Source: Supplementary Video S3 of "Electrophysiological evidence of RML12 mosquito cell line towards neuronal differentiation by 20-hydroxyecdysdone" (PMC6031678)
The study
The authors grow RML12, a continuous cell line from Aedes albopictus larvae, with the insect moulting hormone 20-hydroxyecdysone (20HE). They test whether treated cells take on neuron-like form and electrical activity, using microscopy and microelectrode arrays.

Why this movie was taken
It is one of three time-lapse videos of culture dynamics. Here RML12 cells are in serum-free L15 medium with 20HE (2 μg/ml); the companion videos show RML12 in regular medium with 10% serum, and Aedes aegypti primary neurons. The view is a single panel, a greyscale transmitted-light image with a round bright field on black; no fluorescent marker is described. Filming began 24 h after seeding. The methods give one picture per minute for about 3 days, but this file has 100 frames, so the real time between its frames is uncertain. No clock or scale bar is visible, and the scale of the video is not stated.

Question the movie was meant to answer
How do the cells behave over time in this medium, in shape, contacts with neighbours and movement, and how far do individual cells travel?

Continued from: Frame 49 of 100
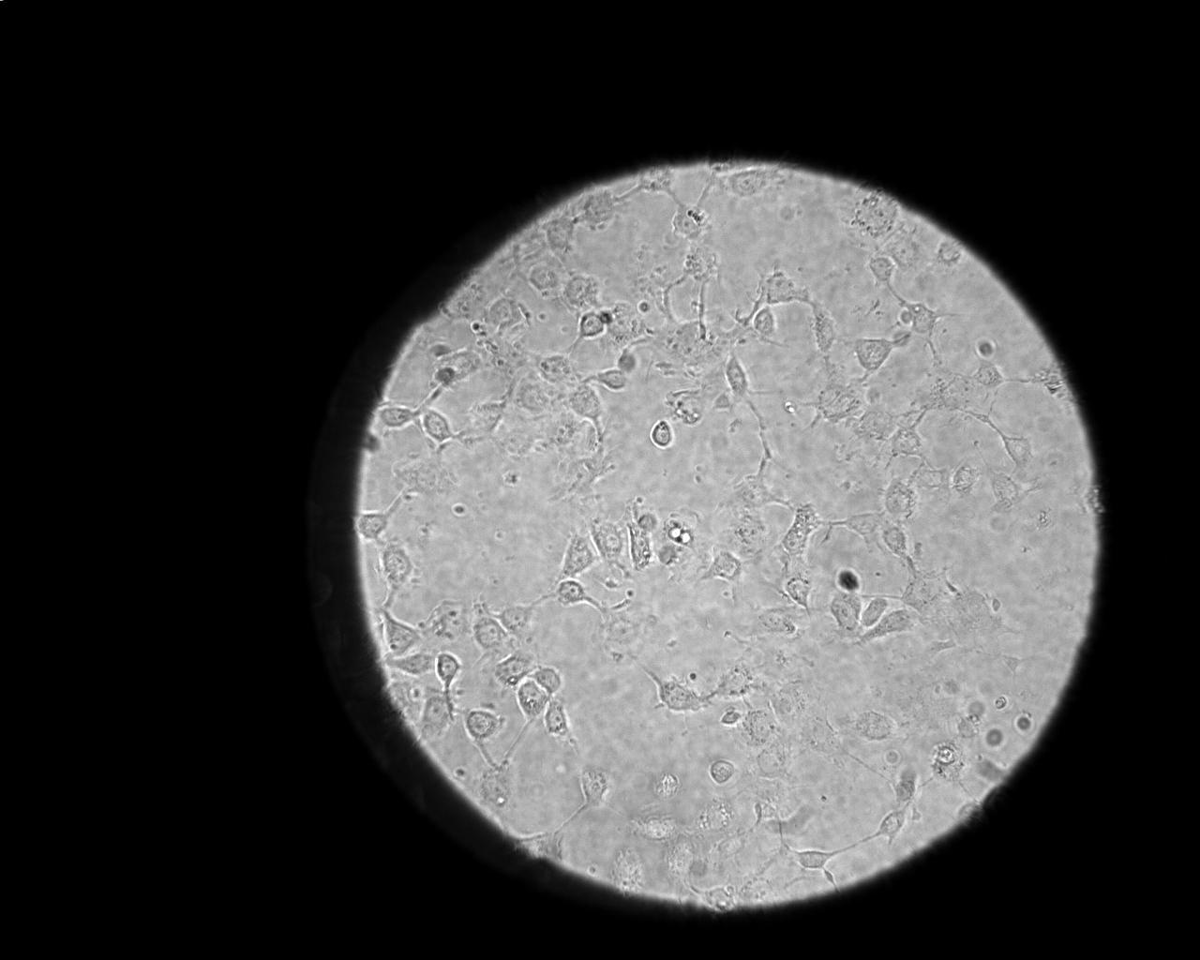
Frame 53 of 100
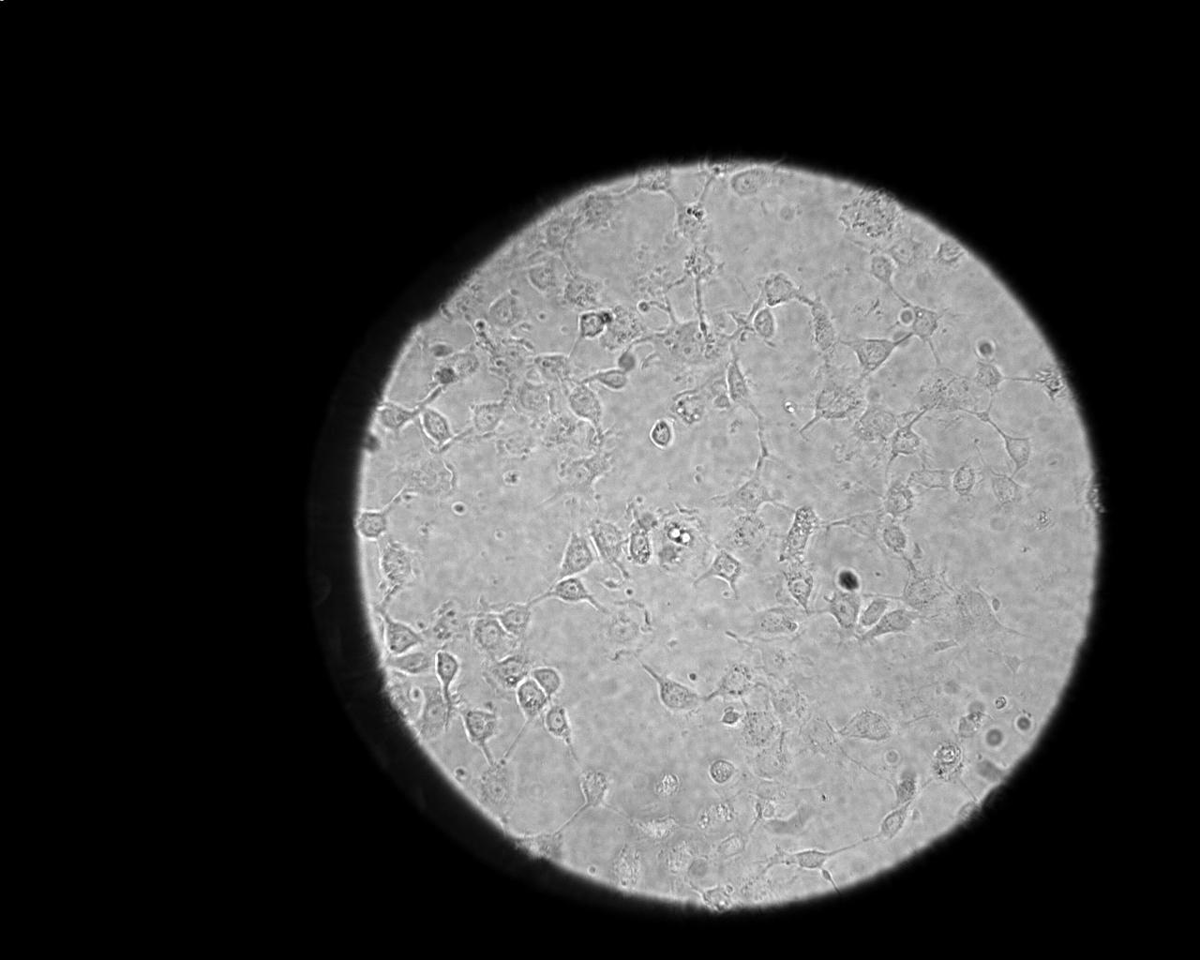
Several flat cells are now converting spread margins into a few tapered processes, a polarisation that leaves their bodies in place. The central slender cell's partner changes most clearly: over successive frames its faint sheet condenses into an angular body with a new sideways process, while the long shaft from above and the link to the granular cell both hold. This firms up the reconnection that was only probable before.

Nearby, a squarish cell becomes star-shaped, and an oval cell in the lower right narrows into a teardrop with a short process. A ragged cell to the right of the slender cell also draws its short stub out into a long, straight process over the interval. Edge retraction around remaining adhesions could leave such arms behind, with actin-driven growth adding others.

The opposite also occurs: the cell with bright inclusions regains a ruffled rim, and the granular disc near the upper right edge broadens. The bipolar cell keeps both processes, so some polarity persists, but these shapes do not show neuronal commitment.

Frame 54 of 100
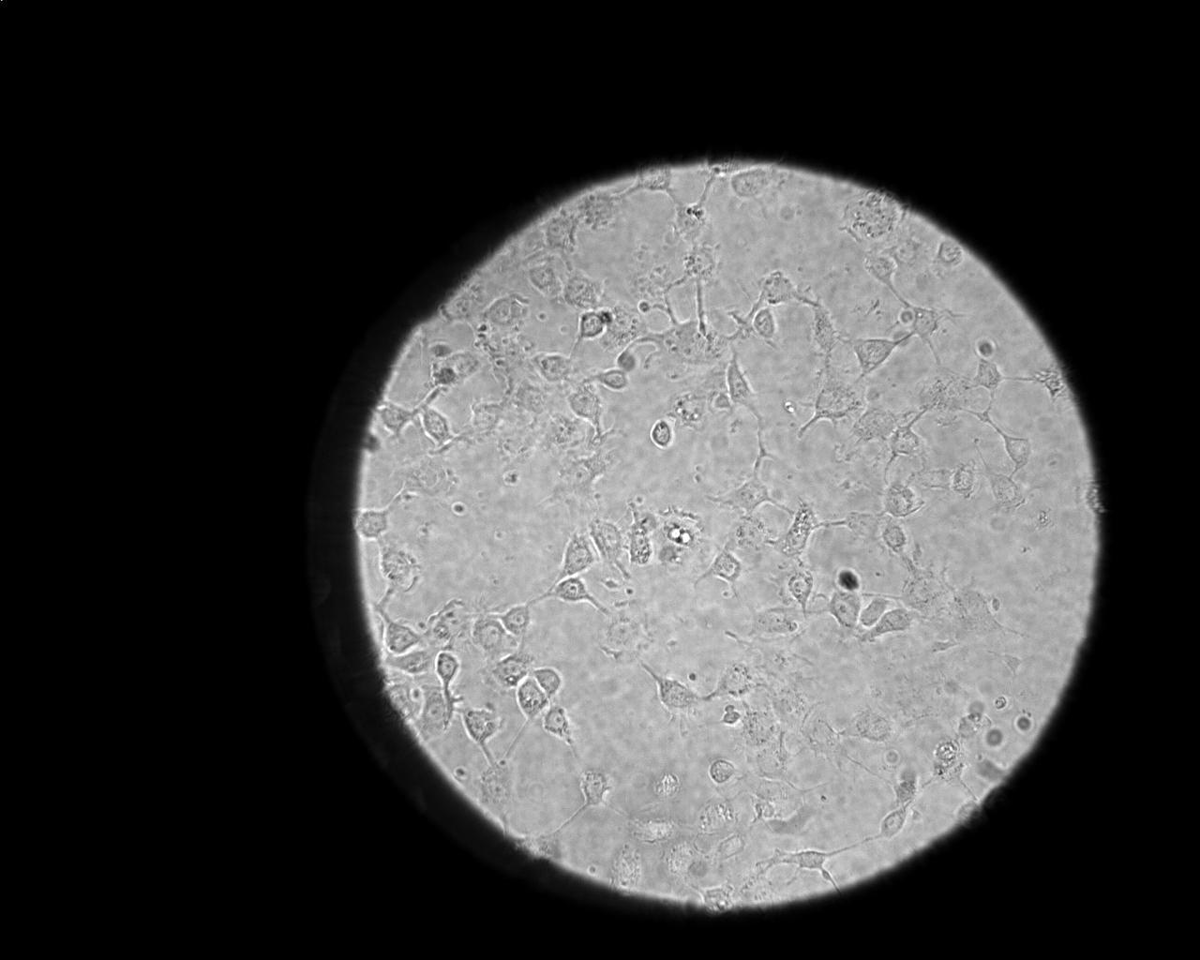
Polarisation in these cells is quickly reversible: within one frame, some gain defined arms while others lose theirs. The granular elongated cell above the dark round body pulls in to a more triangular form. Its bridge toward the flat neighbour on its right becomes thicker and sharper, and a short extension appears on its other side. That neighbour's tapered sheet shrinks to a small, faint body, so contraction may be putting the bridge under tension, though added material could also thicken it. The ragged cell just below condenses into a teardrop, keeping its downward process.

The oval cell in the lower right does the opposite: its recent teardrop flattens into a faint, granular disc, so that polarity was short-lived. The bipolar cell keeps both processes but sprouts fine spikes from its underside, either filopodia or retraction fibres.

The slender cell's long shaft and its partner's link to the granular cell persist, and bodies hardly move. Fast changes at the margins over a steadier set of attachments still explain this better than migration.

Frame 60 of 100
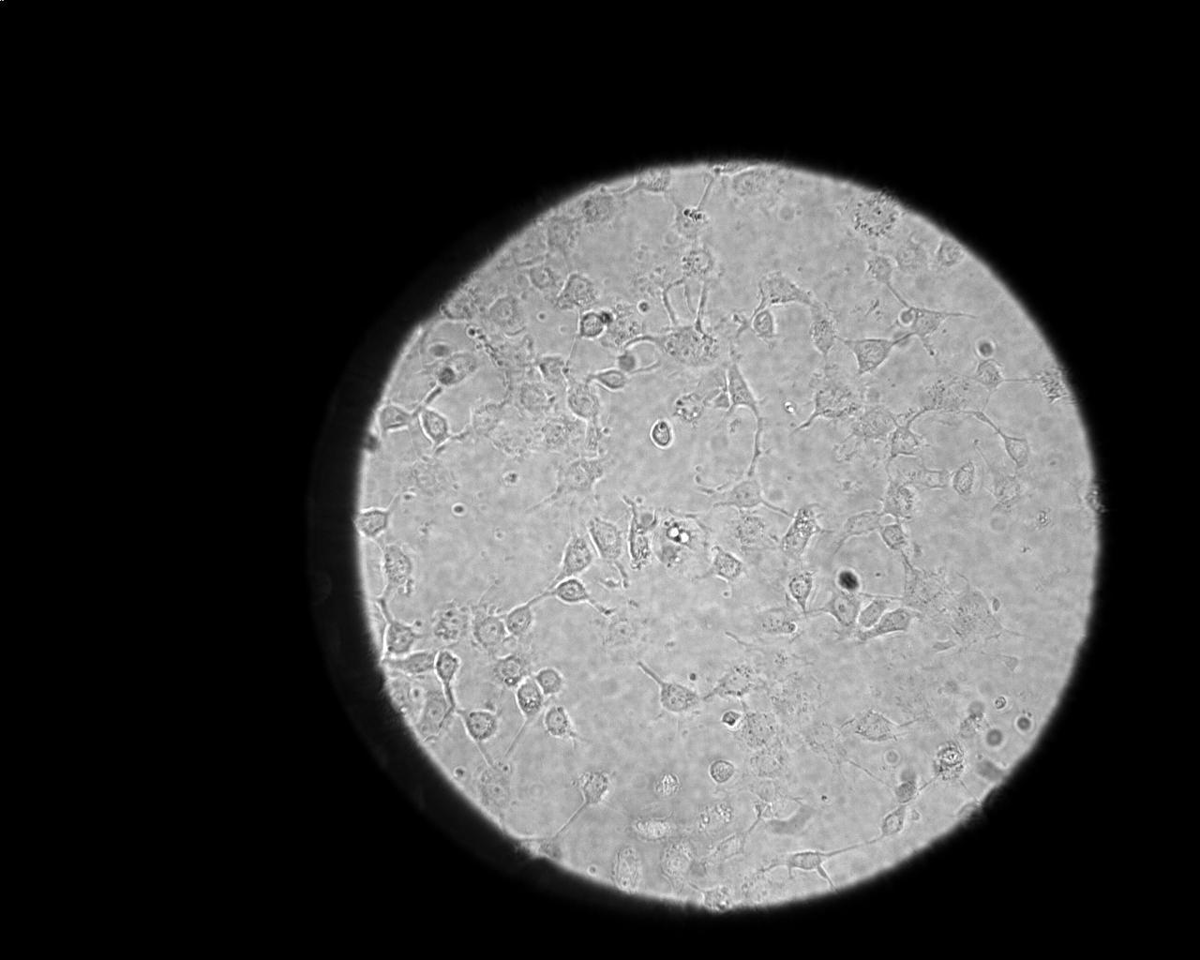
The cells are trading one set of contacts for another while their bodies stay near their sites, so even recent bridges prove temporary. The granular cell above the dark round body has largely lost its thick rightward bridge as the shrunken neighbour re-spreads into a tapered sheet. It remains linked to the slender cell's partner on its other side. Toward the right edge, the process that had joined a neighbour's long arm has also withdrawn.

Elsewhere, the ragged cell beside the one with bright inclusions grows an upward process about midway through the interval and keeps it. In the lower right, the oval cell turns from a disc back into an angular shape with extensions, repolarising after its earlier loss. The bipolar cell becomes rounder, but both arms persist.

The slender cell's shaft now bows instead of running nearly straight, while its partner extends a curling side process. The slender cell's body, which had drawn away by nearly half a body width, has been sliding back toward its partner, so the bow probably reflects slack in a shaft still held at its far end; bending alone cannot measure force.

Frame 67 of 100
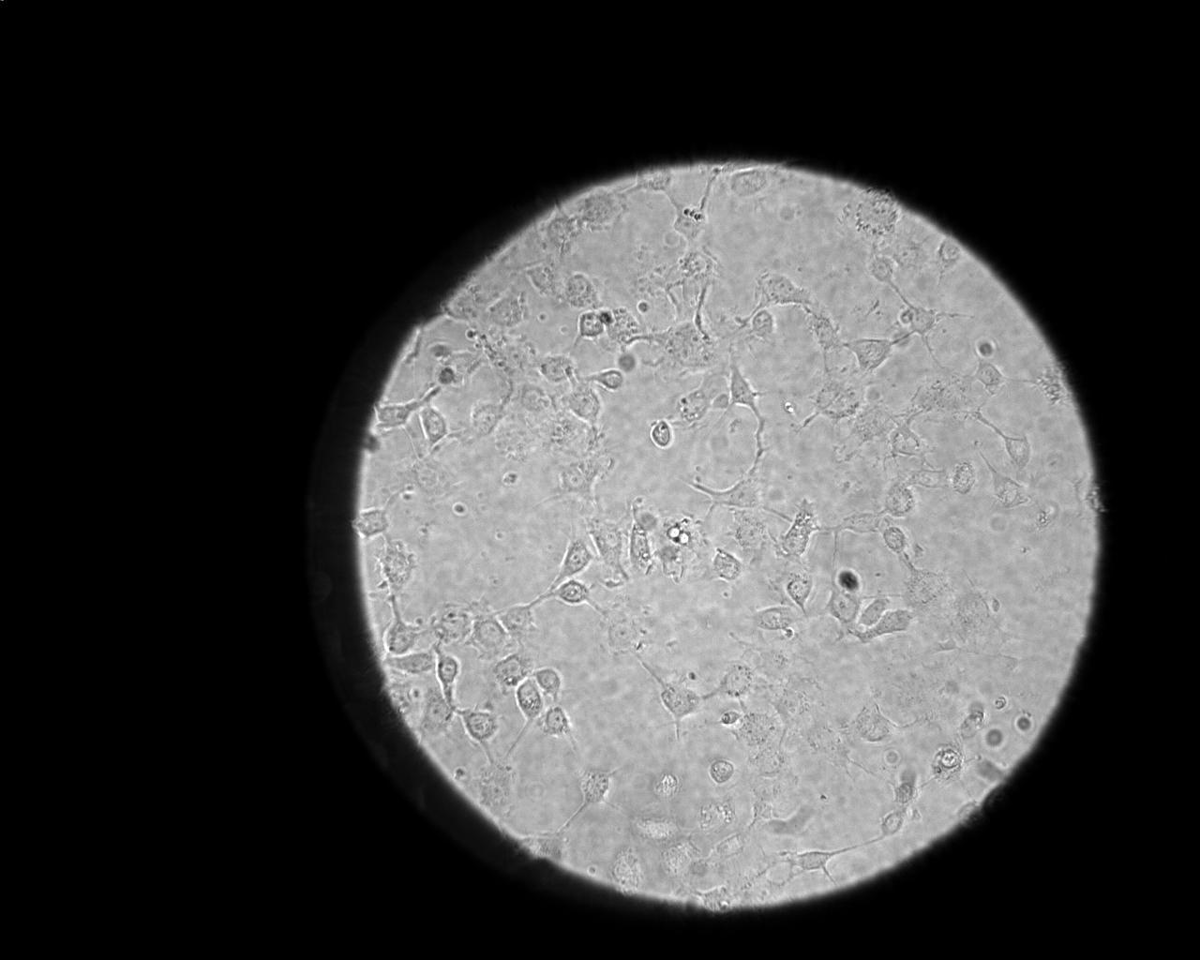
The cells rebuild a link reported as lost, so their contacts can be remade at the same place. Above the dark round body, the re-spread neighbour first stretches a process back to the granular cell, then narrows into a spindle joined to it by a thin bridge. The neighbour's curved lower edge gives way to a straight, fine thread running down to the cell beside the dark body, so three cells now meet near one junction. Edge retraction around surviving adhesions probably leaves such threads, pulled taut by contraction.

The slender cell's shaft bows further while its body completes its return to its starting site and its partner stretches sideways, the curling process becoming longer and sturdier. Slack from the returning body and a sideways pull from the partner could both bend the shaft. The bipolar cell grows a third, downward process midway through and keeps it, so its two-ended form was not fixed. Toward the right edge, a flat cell raises a tapered arm, whereas the looped process near the teardrop cell in the upper centre disappears. Bodies still barely travel.

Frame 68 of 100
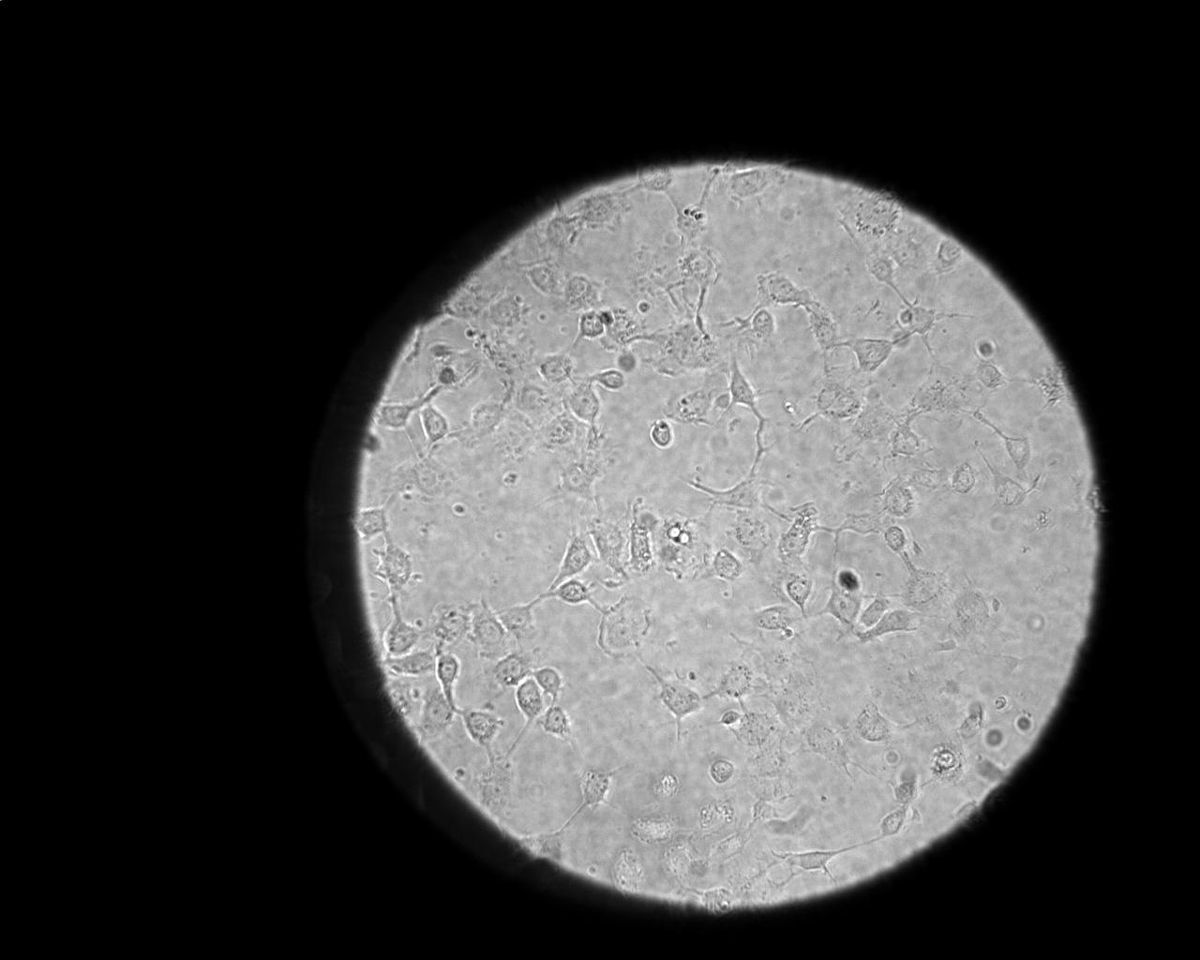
The flat cells' margins turn over again within a single frame, while the network's main attachments hold. To the right of the slender cell, a broad ragged cell pulls in to a compact oval but keeps its tapered tail, which now stands out as a separate arm. This fits the proposal that edges retract around surviving adhesions and leave processes behind, though the tail was already present. An angular cell in the lower right likewise rounds up, but loses its sideways extension, so not every arm is spared.

Other cells move the opposite way. Beside the two touching cells in the lower centre, a faint cell spreads a broad sheet with a curled, sharply defined rim, probably an actin-rich edge. Near the upper right, one cell gains a long process opposite its existing one, and a cell toward the right edge adds a short side arm.

The rebuilt three-way junction persists, its bridge somewhat thicker, and the slender cell's bent shaft still reaches its partner. Bodies stay in place.

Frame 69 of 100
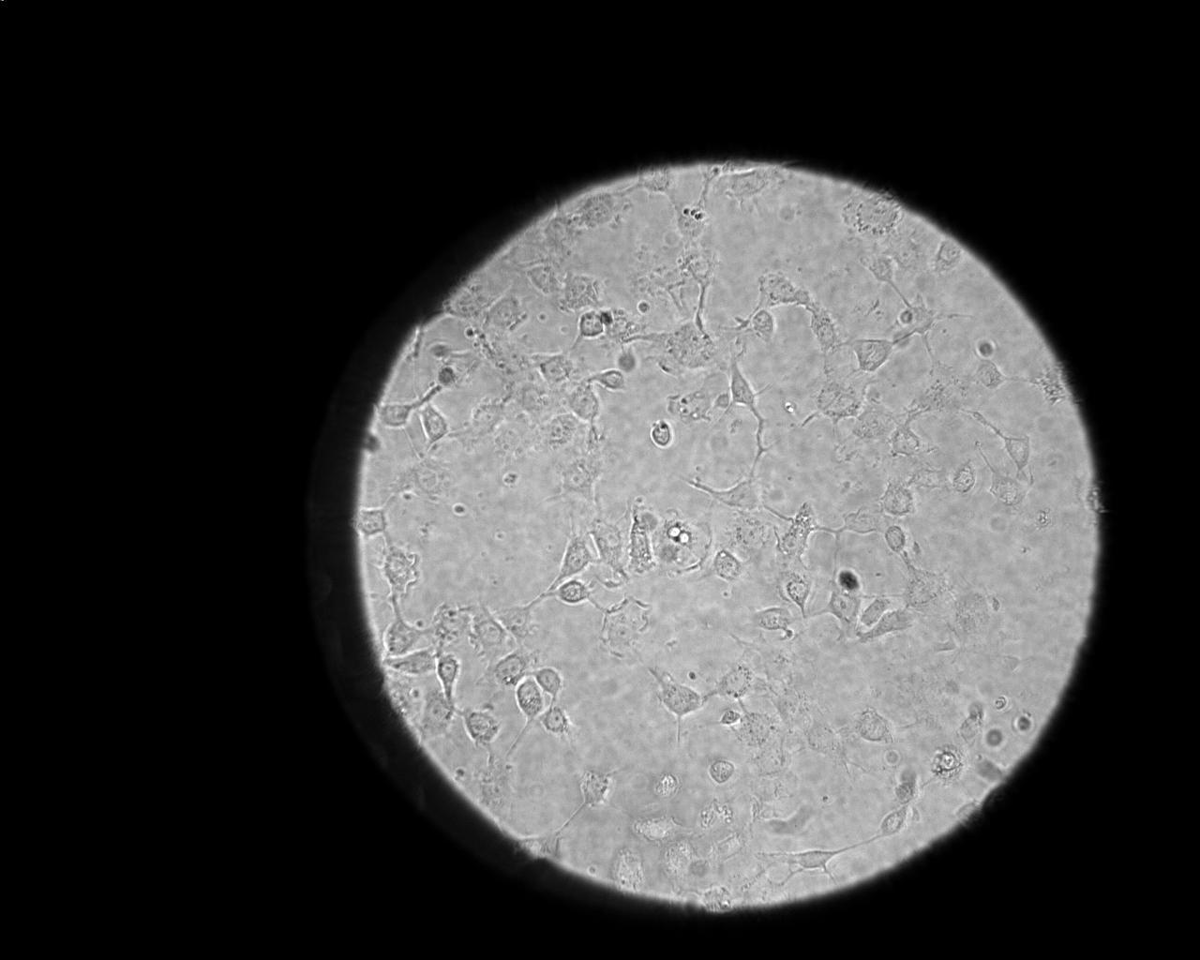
The cells give up several newly made extensions almost as soon as they form, while the older attachments hold. Near the upper right, the long process reported in the last note is gone, and toward the right edge the other cell loses its short side arm and rounds off. Both were probably actin-based probes that never became stably anchored.

The margins reverse just as quickly. In the lower centre, the faint cell's broad sheet shrinks and its continuous curled rim breaks into ragged arcs. The cell with bright inclusions does the opposite: its beaded edge spreads into a wide, rounded sheet whose thickened border approaches the compact cell beside it. The oval cell to the right of the slender cell turns slightly ragged again but keeps its sturdy tail, so that arm outlasts the changes in its margin.

The slender cell still reaches its partner, the partner's link to the granular cell and the three-way junction persist, and the third arm of the once-bipolar cell remains. Bodies stay in place, so exploration is again local.

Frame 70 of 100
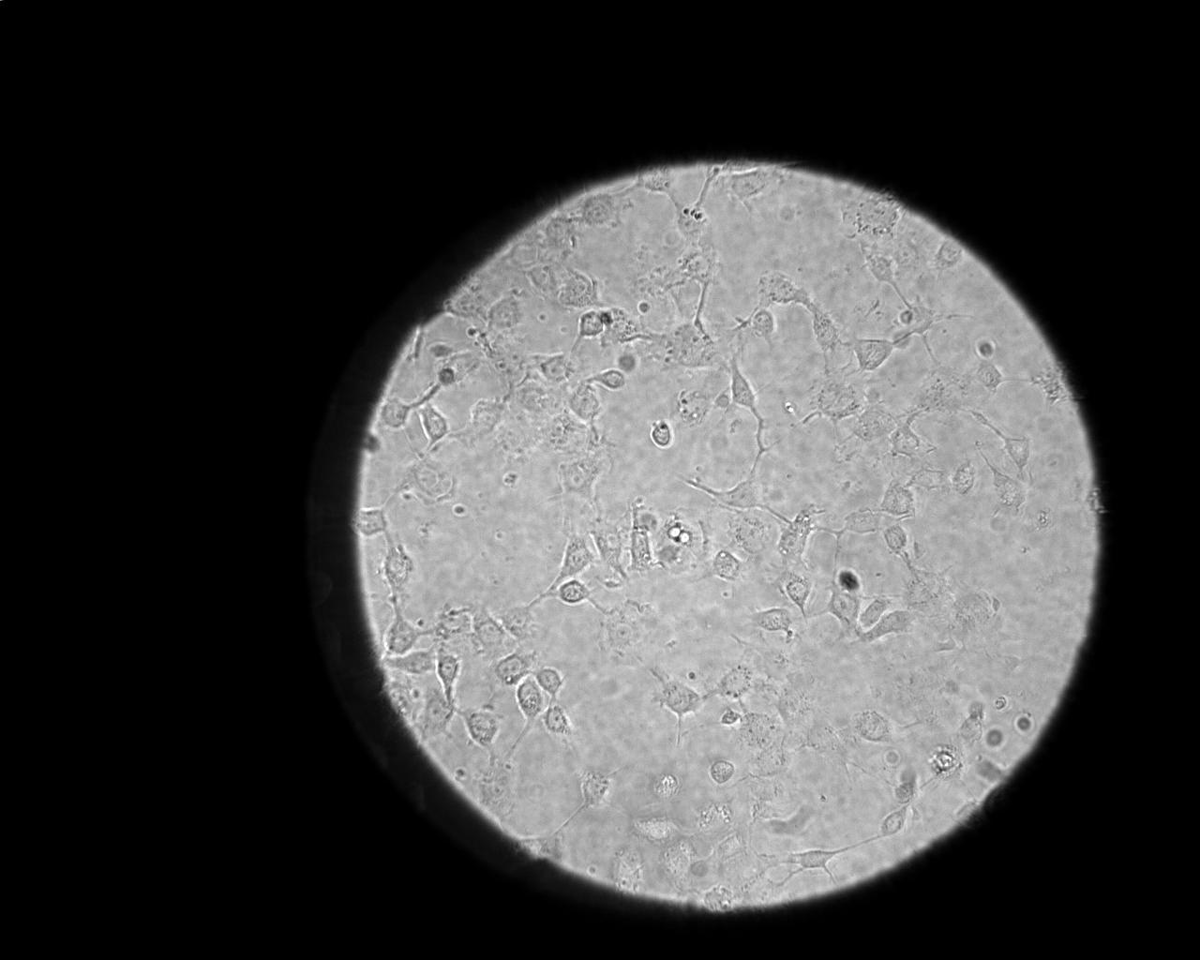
The flat cells retract the sheets they had just spread, while the older links among their neighbours survive. In the lower centre, the faint cell's ragged arcs collapse to a dim granular body with a short wavy strand, yet the neighbour's process still reaches it. The cell with bright inclusions loses most of its wide rounded sheet, leaving a thin arc on the side facing the compact cell, and the ragged cell beside it narrows. Loss of adhesion followed by actomyosin contraction probably explains both, with strands marking where the edge held longest.

Other cells spread or polarise: the faint cell near the left edge becomes a sharply outlined disc again, and the oval cell left of the teardrop cell draws out a point away from it.

The slender cell's partner narrows while keeping its sideways arm, and its link to the granular cell looks sturdier. The shaft, the three-way junction and the once-bipolar cell's three arms persist, with bodies in place.

